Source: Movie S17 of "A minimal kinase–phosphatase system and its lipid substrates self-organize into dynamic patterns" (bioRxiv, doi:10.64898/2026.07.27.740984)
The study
The authors put purified MavQ (a PI 3-kinase, makes PI3P from PI) and SidP (a PI 3-phosphatase, removes that phosphate) on an artificial supported lipid bilayer on glass, with ATP, and film the proteins and lipids. There are no cells.

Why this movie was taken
To follow protein and substrate lipids together in a membrane with low total PI (1%; other movies use 5%). Bilayer: 99% DOPC, 0.9% PI, 0.1% TopFluor TMR PI. Proteins: 20 nM MavQ (25% mEGFP-tagged), 2 µM SidP (unlabelled), 20 nM PI3P probe. ATP was added just before imaging. Three panels, presumably the same field: left, MavQ (orange); middle, TMR PI (blue), a tail-labelled lipid that can be phosphorylated, so it reports PI plus PI3P; right, mTagBFP2-2xFYVE_Hrs (purple), which reports PI3P. Confocal; printed clock 0 to 180 min, 91 frames, so about 2 min apart. Scale bar 50 µm.

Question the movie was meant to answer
How are MavQ, the labelled PI pool and the PI3P probe each distributed across the membrane over time, and how, if at all, do their distributions relate?

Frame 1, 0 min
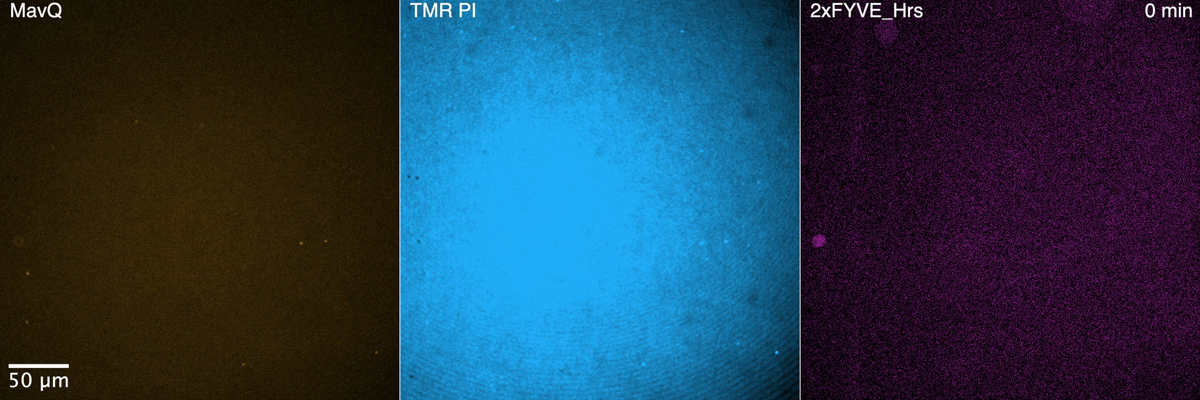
This is a minimal lipid-signalling circuit without cells: two Legionella enzymes acting on opposite sides of one reaction on a supported, mostly DOPC bilayer. MavQ uses ATP to phosphorylate PI to PI3P, and SidP removes that phosphate. In earlier work in host cells, this pair self-organised into dynamic membrane patterns, with MavQ thought to be recruited by its own product and SidP opposing it. Such a loop can amplify small local differences, provided that proteins exchange with solution and lipids diffuse within the membrane.

Here PI totals only 1%, so the substrate might limit the reaction. TMR PI keeps its fluorescent tail when phosphorylated, so its signal should stay even if lipid is merely converted and would change only if PI plus PI3P were physically redistributed. The FYVE probe reports PI3P alone.

Just after ATP addition, the membrane shows no organised pattern. MavQ is faint and nearly even apart from a few specks, so little has gathered on the bilayer. FYVE is close to noise, giving no sign of appreciable PI3P. TMR PI covers the membrane continuously; its broad bright centre is probably uneven illumination and display saturation, not a PI domain, and could hide subtle differences there.

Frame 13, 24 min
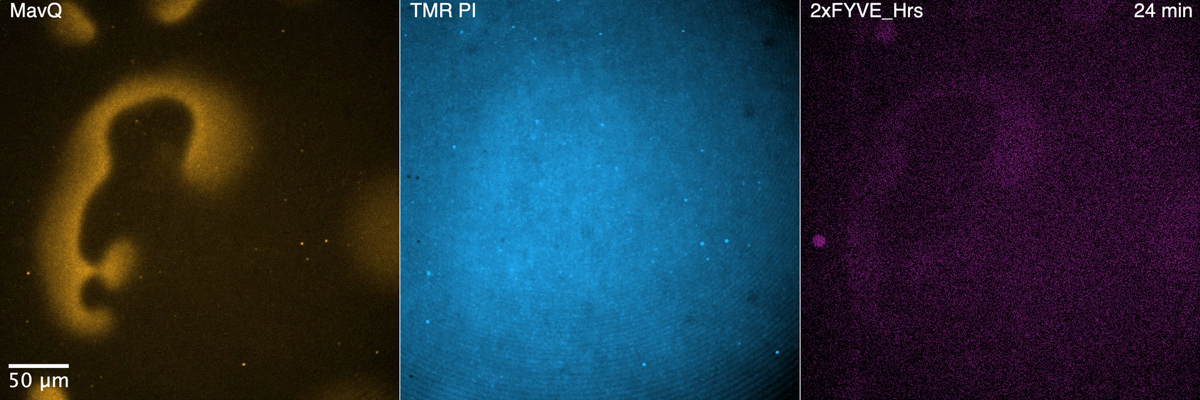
After a lag of several minutes, MavQ starts a self-reinforcing reaction and the membrane behaves as an excitable medium. Diffuse MavQ patches appear near opposite edges by 8 min. By 12 min they have spread at tens of micrometres per minute, leaving sharply bounded, MavQ-poor interiors. A graded front with an abrupt rear fits PI3P recruiting more MavQ ahead, followed by delayed removal, probably by SidP (unlabelled, so unseen) or through local PI depletion.

Where the two waves converge, MavQ is confined by 16 min to narrow, broken bands. These do not die out: their remnants broaden and by 24 min form a curled wave with open ends. A new patch is rising in membrane cleared earlier, so that membrane has regained excitability.

FYVE follows the MavQ fronts from about 10 min and then the bands, so PI3P is concentrated there from the start. TMR PI joins later: compared with its own pre-wave image it is unchanged beneath the broad fronts at 10 min, but from 16 min it is roughly 5-8% brighter beneath the denser bands. Conversion alone cannot do this, so labelled PI/PI3P begins to gather where MavQ becomes concentrated. All three signals dim together in the first 6 min, probably an imaging effect rather than lipid loss.

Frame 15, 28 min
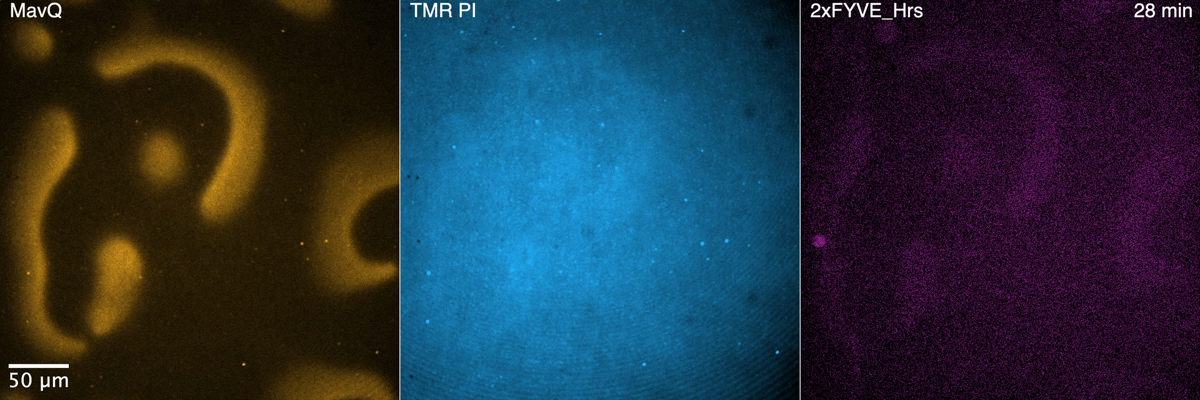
The excitable membrane is now repeating its cycle: MavQ builds up, spreads, then is lost from the middle outward. The patch near one edge first grows as a filled disc. Within about 2 min its centre empties over tens of micrometres, leaving a ring open at the field edge. No other wave touches it, so the clearing probably comes from delayed local inhibition: SidP activity, substrate depletion or both.

The curled wave splits where its band had thinned, as the MavQ-losing rear catches the advancing front. Both pieces keep moving outward at roughly 5-8 µm/min, and the inner hook separates into an elongated patch. A new MavQ focus grows in the cleared interior, disconnected from the bands, again showing recovery.

FYVE matches the arcs, ring and isolated patches, so PI3P still tracks MavQ. Compared with its pre-wave image, TMR PI is about 6% brighter along both arcs, the ring and the isolated patches, and this brightening has moved with them since 24 min. Labelled PI/PI3P is therefore gathering beneath travelling waves, not only beneath stationary patches, perhaps held by binding to MavQ or the probe. The total labelled pool is not depleted there, though unphosphorylated PI could still be, because TMR PI cannot tell PI from PI3P.

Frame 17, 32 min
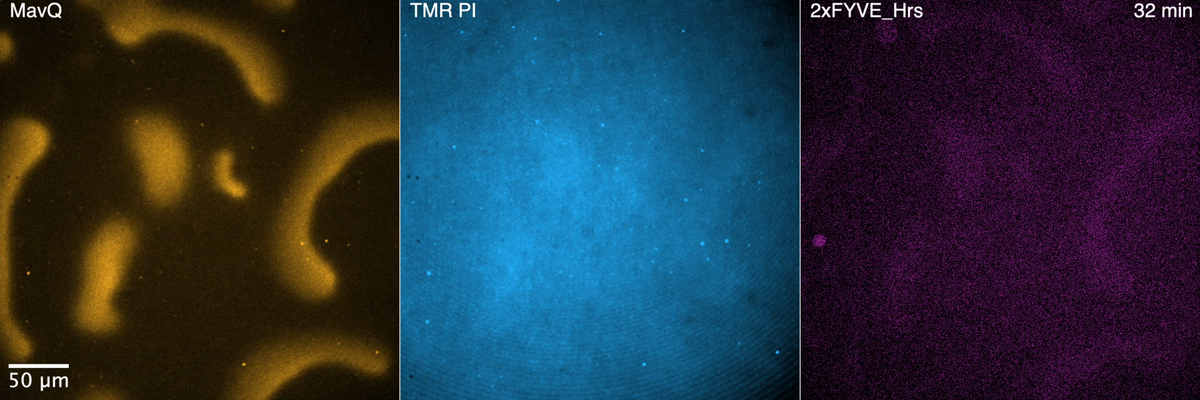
Neighbouring MavQ waves now extinguish each other without touching, so inhibition reaches beyond the bands. The curled wave's limb facing the oncoming ring stops advancing while its rear keeps moving. That limb is a thin neck by 30 min and breaks by 32 min, stranding a small bent fragment. The ring similarly loses the limb facing the patch below it, which has itself hollowed into an arc. Where unopposed, the ring still expands at about 9 µm/min. Neighbours may be competing for PI, though membrane still refractory from earlier waves would also stall a front.

The interior focus grows into an oval tens of micrometres long, still unhollowed.

TMR PI, compared with its pre-wave image, is about 8% brighter beneath MavQ and redraws much the same pattern: both interior patches, the surviving arcs, the ring and the stranded fragment. Where MavQ leaves, the brightening goes too. Conversion alone cannot do this, so labelled PI/PI3P is moving within the membrane, perhaps held by binding. TMR PI shows no deep trough just ahead of the bands, so any competition would have to act through conversion of PI rather than loss of the total pool. FYVE follows the bands more strongly, about 29% above nearby membrane at 30 min.

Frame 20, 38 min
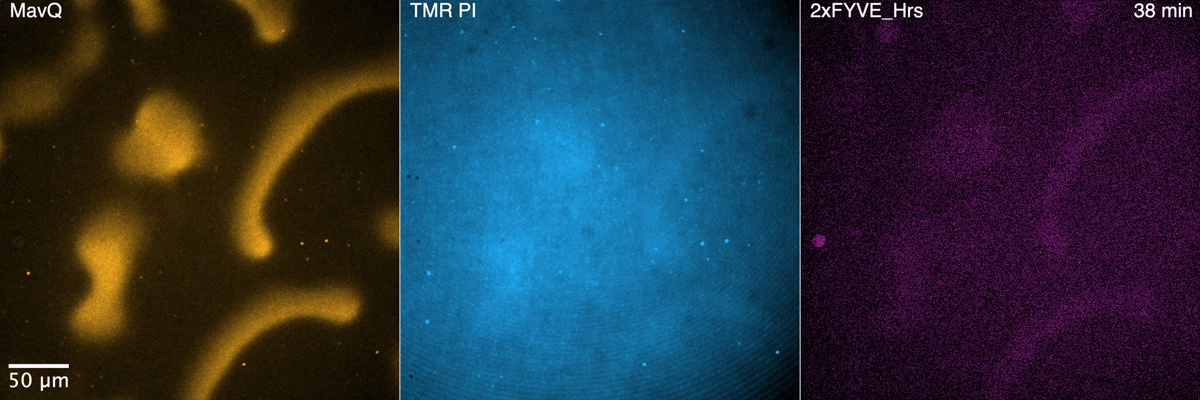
The membrane keeps sustaining MavQ waves, now mostly as bands with free ends, while recovered areas re-excite. The opposing arcs advance at roughly 7-8 µm/min, but the right-hand one narrows and its free end draws back into a bright, rounded tip, suggesting that its MavQ-losing rear is catching the front.

The stranded fragment is no longer separate by 34 min, as the upper interior patch stretches toward it; merger and extinction cannot be distinguished. That patch then contracts to a compact blob. The lower one is invaded from its side and pinches into a dumbbell, so inhibition has finally reached it without hollowing its centre.

Diffuse MavQ appears almost together over tens of micrometres in cleared membrane at the upper left, probably local recovery rather than a travelling front. Another focus rises inside the ring.

TMR PI is about 9% brighter beneath both patches and along the whole length of both arcs, and this moves with them, so labelled PI/PI3P travels with the waves or is gathered afresh as they advance. FYVE follows the same structures, nearly 30% above nearby membrane.

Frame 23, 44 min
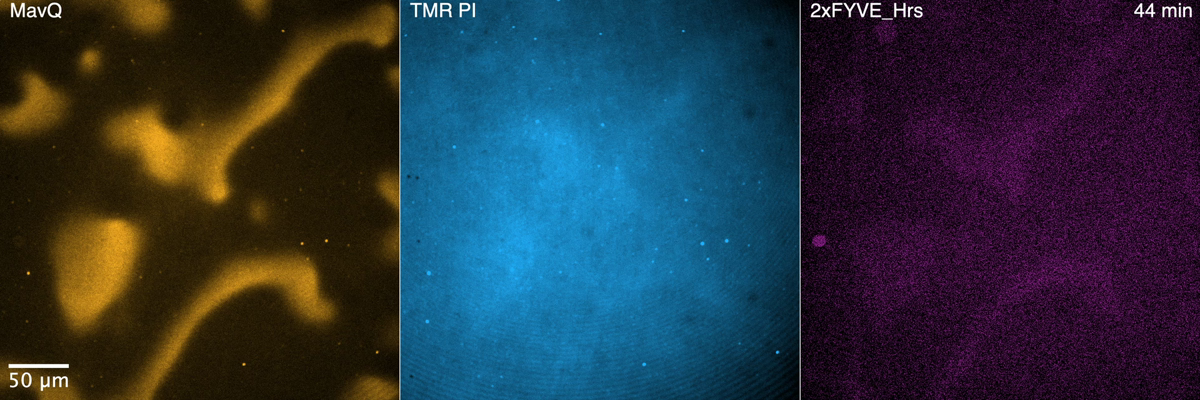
The free ends of the MavQ bands now hook back into membrane that the waves had cleared, showing that it can be re-excited. While the lower arc advances at roughly 6-7 µm/min, its tip bends behind it by 44 min. The upper arc's tip hooks similarly at 42 min, then the connection clears, leaving a faint spot where the hook had reached. Continued curling would make spirals, but these hooks are too short to show that.

The dumbbell did not split: its waist refills by 40 min, then MavQ spreads diffusely leftward across membrane it had vacated, so that invasion was temporary and recovery takes only minutes. Upper left, the diffuse MavQ sharpens into a band that breaks up.

Inhibition between neighbours is not absolute: MavQ fills the gap between the upper patch and the approaching arc, joining them. Local recovery and available PI probably decide whether neighbours fuse or extinguish.

FYVE marks this junction, placing PI3P there. TMR PI is about 9% brighter along the joined patch and arc and along the lower arc, including its bent tip, so labelled PI/PI3P keeps gathering with MavQ as bands change shape.

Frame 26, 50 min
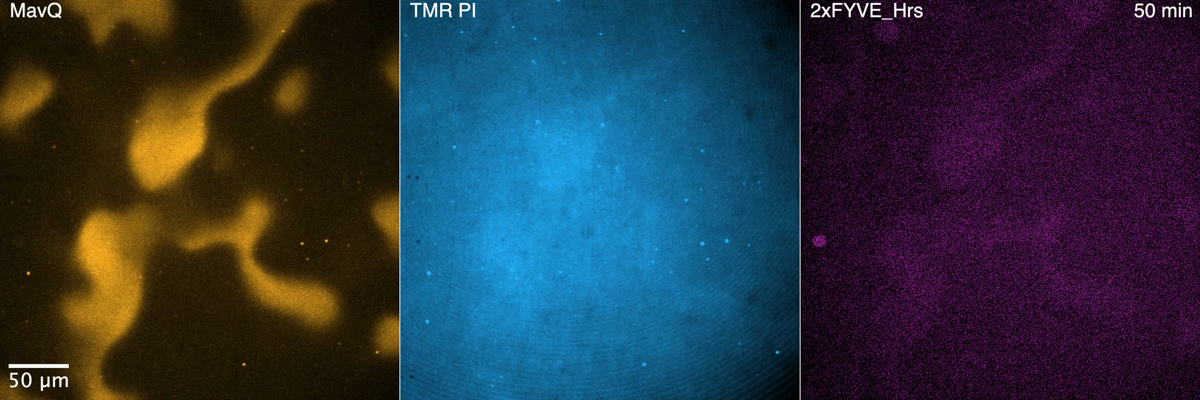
MavQ waves are again joining and breaking, with the outcome set locally. The faint remnant left by the upper arc's hook, lying ahead of the lower arc, grows by 46 min, and by 48 min MavQ has filled the gap as the crest, advancing about 5 µm/min, reaches it. The result is a three-way junction, still present at 50 min, as expected if the membrane between them was excitable. The arc's left limb also meets the lower patch, but its thin neck clears by 50 min, leaving a free end. Its narrow MavQ reserve was probably overtaken from behind.

The upper patch and arc tip round up into one compact domain. The lower patch, cut in from its left, becomes brightest there and grades rightward, so it may be turning into a directed wave. A new focus rises behind the upper arc, showing recovery. The lower arc's hook does not curl further.

FYVE marks the rounded domain, the junction and the bands, placing PI3P there. TMR PI is about 9% brighter beneath both large patches and follows the thin bands too. It becomes more compact with the upper patch. Because this is measured against the membrane's own pre-wave image, uneven illumination does not explain it.

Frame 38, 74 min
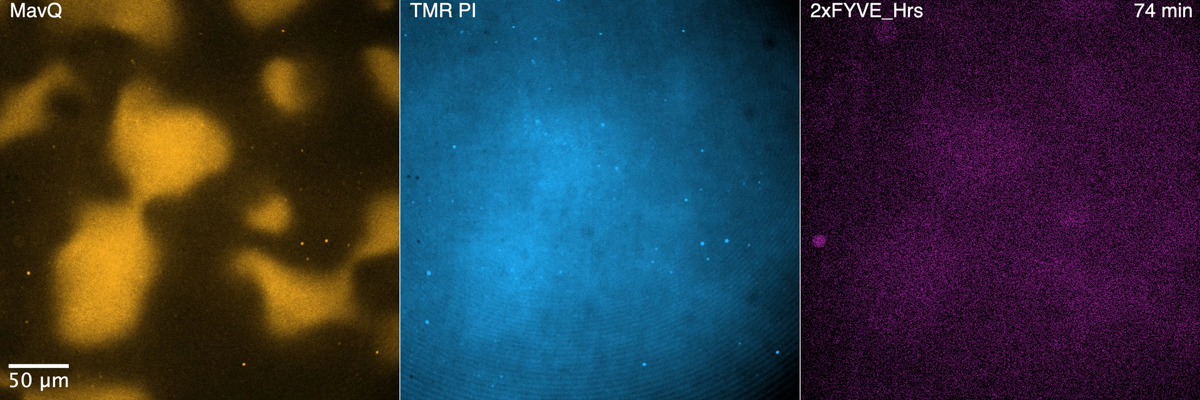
The reaction is shifting from travelling waves towards anchored MavQ domains whose margins oscillate. By 54 min the upper domain joins the crest below it while the lower arc detaches, breaking the three-way junction. From about 62 min the two large domains hold their positions and stay filled, linked by a neck that repeatedly narrows and broadens.

Similar shapes return roughly every 8 min: the upper domain extends sideways at 54, 62 and 70 min but points upward at 58, 66 and 74. The smaller right-hand domains alternately connect and separate. MavQ gain and loss therefore still cycle at the edges, while the cores resist clearing. Locally gathered PI might let kinase outpace SidP there, though this is a guess.

FYVE overlaps the large domains and the smaller ones, about 25% above nearby membrane, placing PI3P there. TMR PI is now about 11-12% brighter beneath the domains, slightly more than beneath the earlier waves, and it also marks the smaller right-hand domains. Labelled PI/PI3P therefore stays gathered, and rises a little, as the domains become anchored.

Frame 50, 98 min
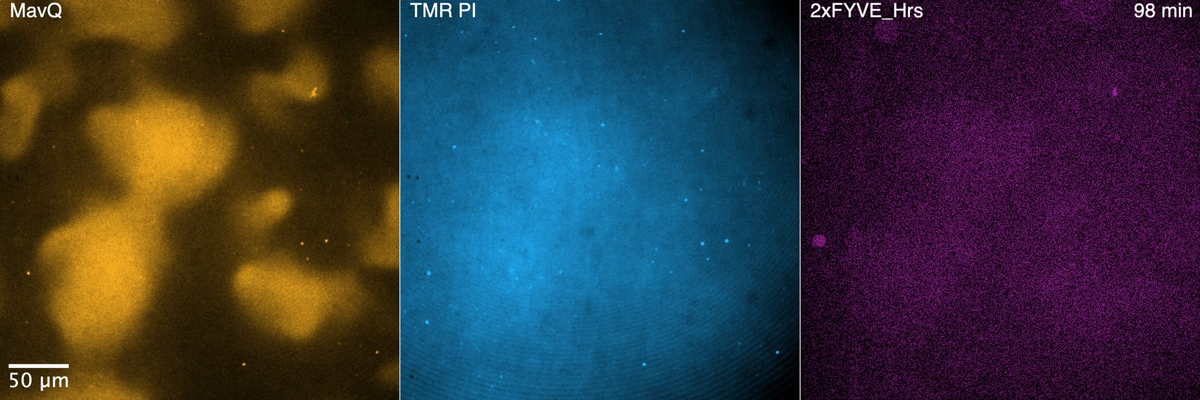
MavQ has settled into long-lived domains with still-excitable margins. The two large domains keep their positions and stay filled for all 24 min, so MavQ gain keeps pace with loss in their cores; binding and unbinding may continue there without being visible. The upper domain reaches leftward at 82, 90 and 98 min and rounds up at 86 and 94, keeping a roughly 8-min rhythm, though the direction and phase of its extensions have shifted.

At 90 min its arm joins the upper-left band around a MavQ-poor hole. By 94 min that link has cleared and MavQ extends along the lower domain's top. A wave may be sweeping down the domains' left flank, but local re-excitation would look similar. The lower-right domain likewise curls around a cleared pocket at 86 and 94 min, then loses its upper limb by 98.

FYVE overlaps the domains, placing PI3P there, though its contrast is slipping from about 25% towards 20% as MavQ-poor membrane brightens. TMR PI stays about 11% brighter beneath the domains. Its changes over 4 min also match those of MavQ at the moving margins, so part of the labelled PI/PI3P gathers and disperses with each cycle while the cores keep theirs. Gathered lipid could help stabilise the cores, but that is a guess.

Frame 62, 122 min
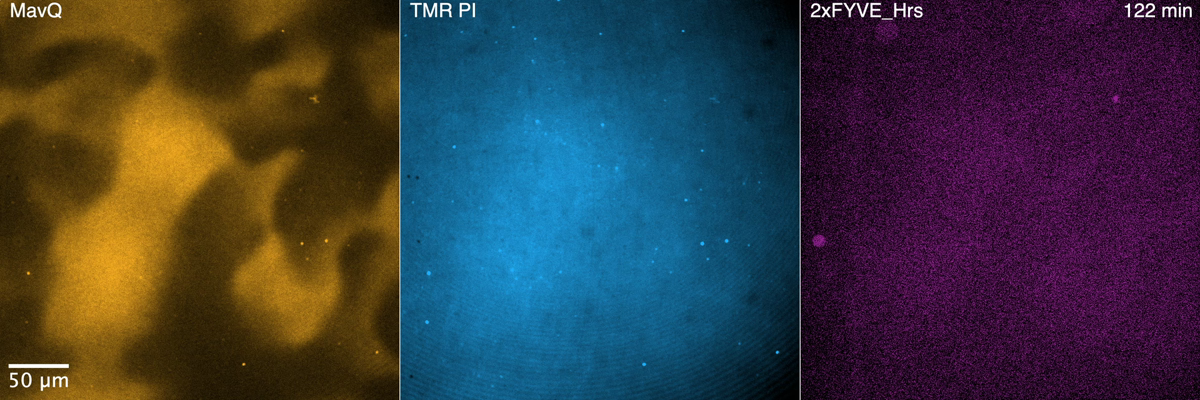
The MavQ domains are joining into a network while their margins keep cycling. The two large domains stay filled, and the neck between them broadens by 114-122 min until they form almost one elongated body.

The roughly 8-min rhythm is clearest on the right. There, similar layouts return at 98, 106, 114 and 122 min, and a different set at 102, 110 and 118. Each return is more connected: the small right-hand patch is isolated at 98 and 106, touches the lower-right domain by 114, and at 122 bridges it to the upper domain. MavQ-poor pockets still open with sharp edges, including one cutting into the lower-right domain, so removal remains active. Perhaps each wave clears its track less completely as inhibition weakens or PI3P lingers; SidP and PI are not separately visible.

FYVE is higher over the domains, now by about 15-18%, and its changes still follow the moving margins, though noise hides the thinnest bridges in single frames. TMR PI is about 9-11% brighter beneath MavQ and also changes with the cycling margins, so labelled PI/PI3P keeps redistributing within minutes rather than staying fixed under the large domains.

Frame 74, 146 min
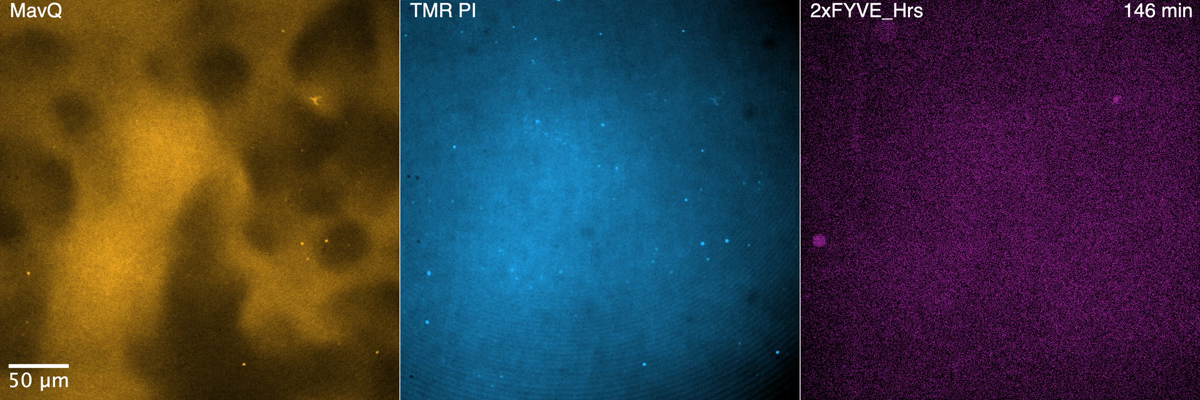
The MavQ pattern has inverted: separate domains in cleared membrane have become a mostly connected MavQ-rich sheet broken by MavQ-poor pockets. The cycle continues but removes less. Similar layouts still return about every 8 min (122, 130, 138 and 146), with a different set at 126, 134 and 142. Rounded pockets at the upper left and lower right, clear at 138 min, return near the same places at 146, the upper-left one smaller, so these are probably repeated local clearings rather than fixed defects.

Membrane between the domains now holds intermediate MavQ and many edges have softened, as if the swing between bound and cleared states were damping. Weaker SidP inhibition or lingering PI3P could do this; gradual nonspecific MavQ binding would also raise the background. The two large domains remain filled as one body, slightly dimmer than before, so the contrast narrows from both sides.

FYVE is about 10% lower in the MavQ-poor pockets than in neighbouring MavQ-rich membrane, so PI3P is still reduced there, but this contrast is shrinking as the probe signal rises everywhere. TMR PI is about 6% lower in the same places and its changes follow the pockets as they open and refill. Labelled PI/PI3P therefore still gathers and disperses with each cycle.

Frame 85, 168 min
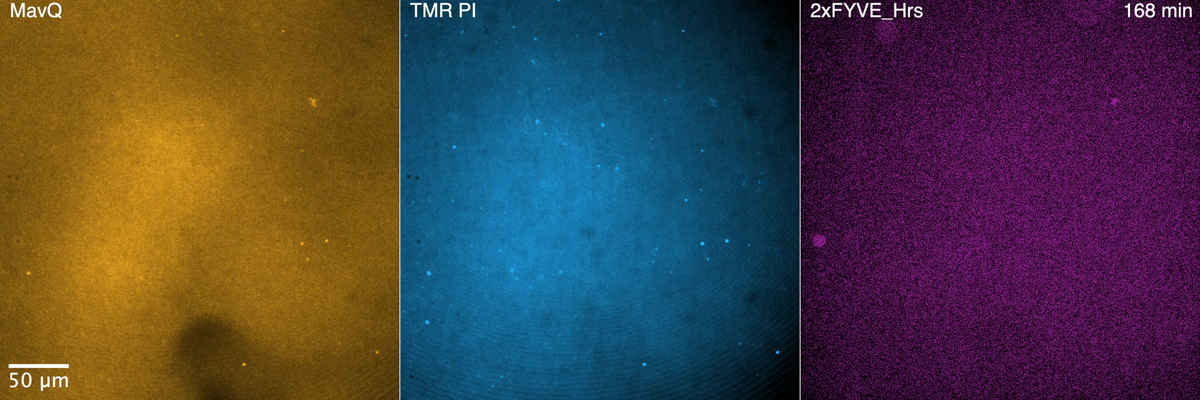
Over most of the membrane the oscillator stops, and MavQ settles into a nearly uniform bound state. The last clear return of the 8-min cycle is at 154 min, when the 146-min pockets reappear; at 150 min a large, sharp-edged pocket had still opened on the right. By 160 min the cleared areas are filling with diffuse MavQ and their edges blur, so recovery happens across whole pockets rather than through sharp inward fronts. At 162-164 min one distinct, sharp-edged pocket enters from the bottom edge, and by 168 min it has travelled about 40 µm inward, near 10 µm/min. This is a surviving removal wave, moving at about the pace of the early MavQ waves.

Failing inhibition, perhaps from SidP losing activity, would leave MavQ's feedback unopposed. Running out of ATP fits less well, since surviving SidP should then strip PI3P and release MavQ.

FYVE becomes brighter and more even, consistent with widespread PI3P, although nonspecific probe binding could contribute. It is still about 9% lower inside the travelling pocket, so PI3P is being removed there. TMR PI is lower there too, by 2-3%. The large domains lose their edges and the TMR PI brightening beneath MavQ falls to roughly 5-6%, as if gathered lipid were spreading out.

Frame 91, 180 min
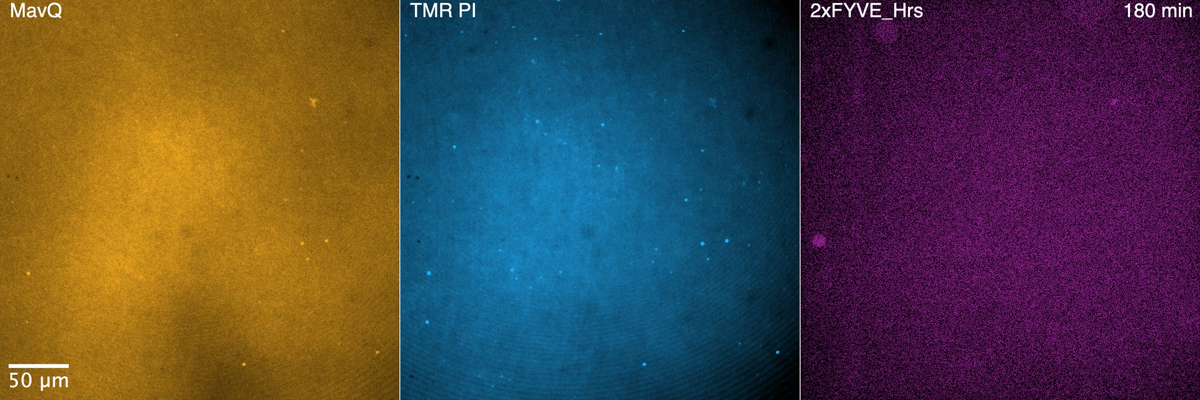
The last visible oscillating region goes quiet, leaving MavQ bound across the whole field. Between 168 and 170 min the remaining MavQ-poor pocket shifts roughly 15 µm further inward and shrinks to about a third of its area, while MavQ returns behind it, so this looks like a final removal wave fading as it travels. By 172 min the pocket is shallow and blurred, and its remnant keeps softening. No new pocket opens by 180 min, longer than the former 8-min period, so kinase-driven binding now prevails. It is not yet a steady state: mean MavQ signal still climbs by more than a tenth from 168 to 180 min, mostly in the dimmer areas. Weakening SidP remains a guess, and nonspecific MavQ binding could contribute.

FYVE is about 7% lower in the pocket at 170 min and becomes even once MavQ refills it. Its overall level has stopped rising, so PI3P, or the probe's ability to report it, has levelled off while MavQ has not. TMR PI is about 2% lower in the pocket at 170 min, and afterwards shows no pattern changing with MavQ. A residual brightening of about 5% at the old domain sites may be slowly exchanging lipid or changed illumination.

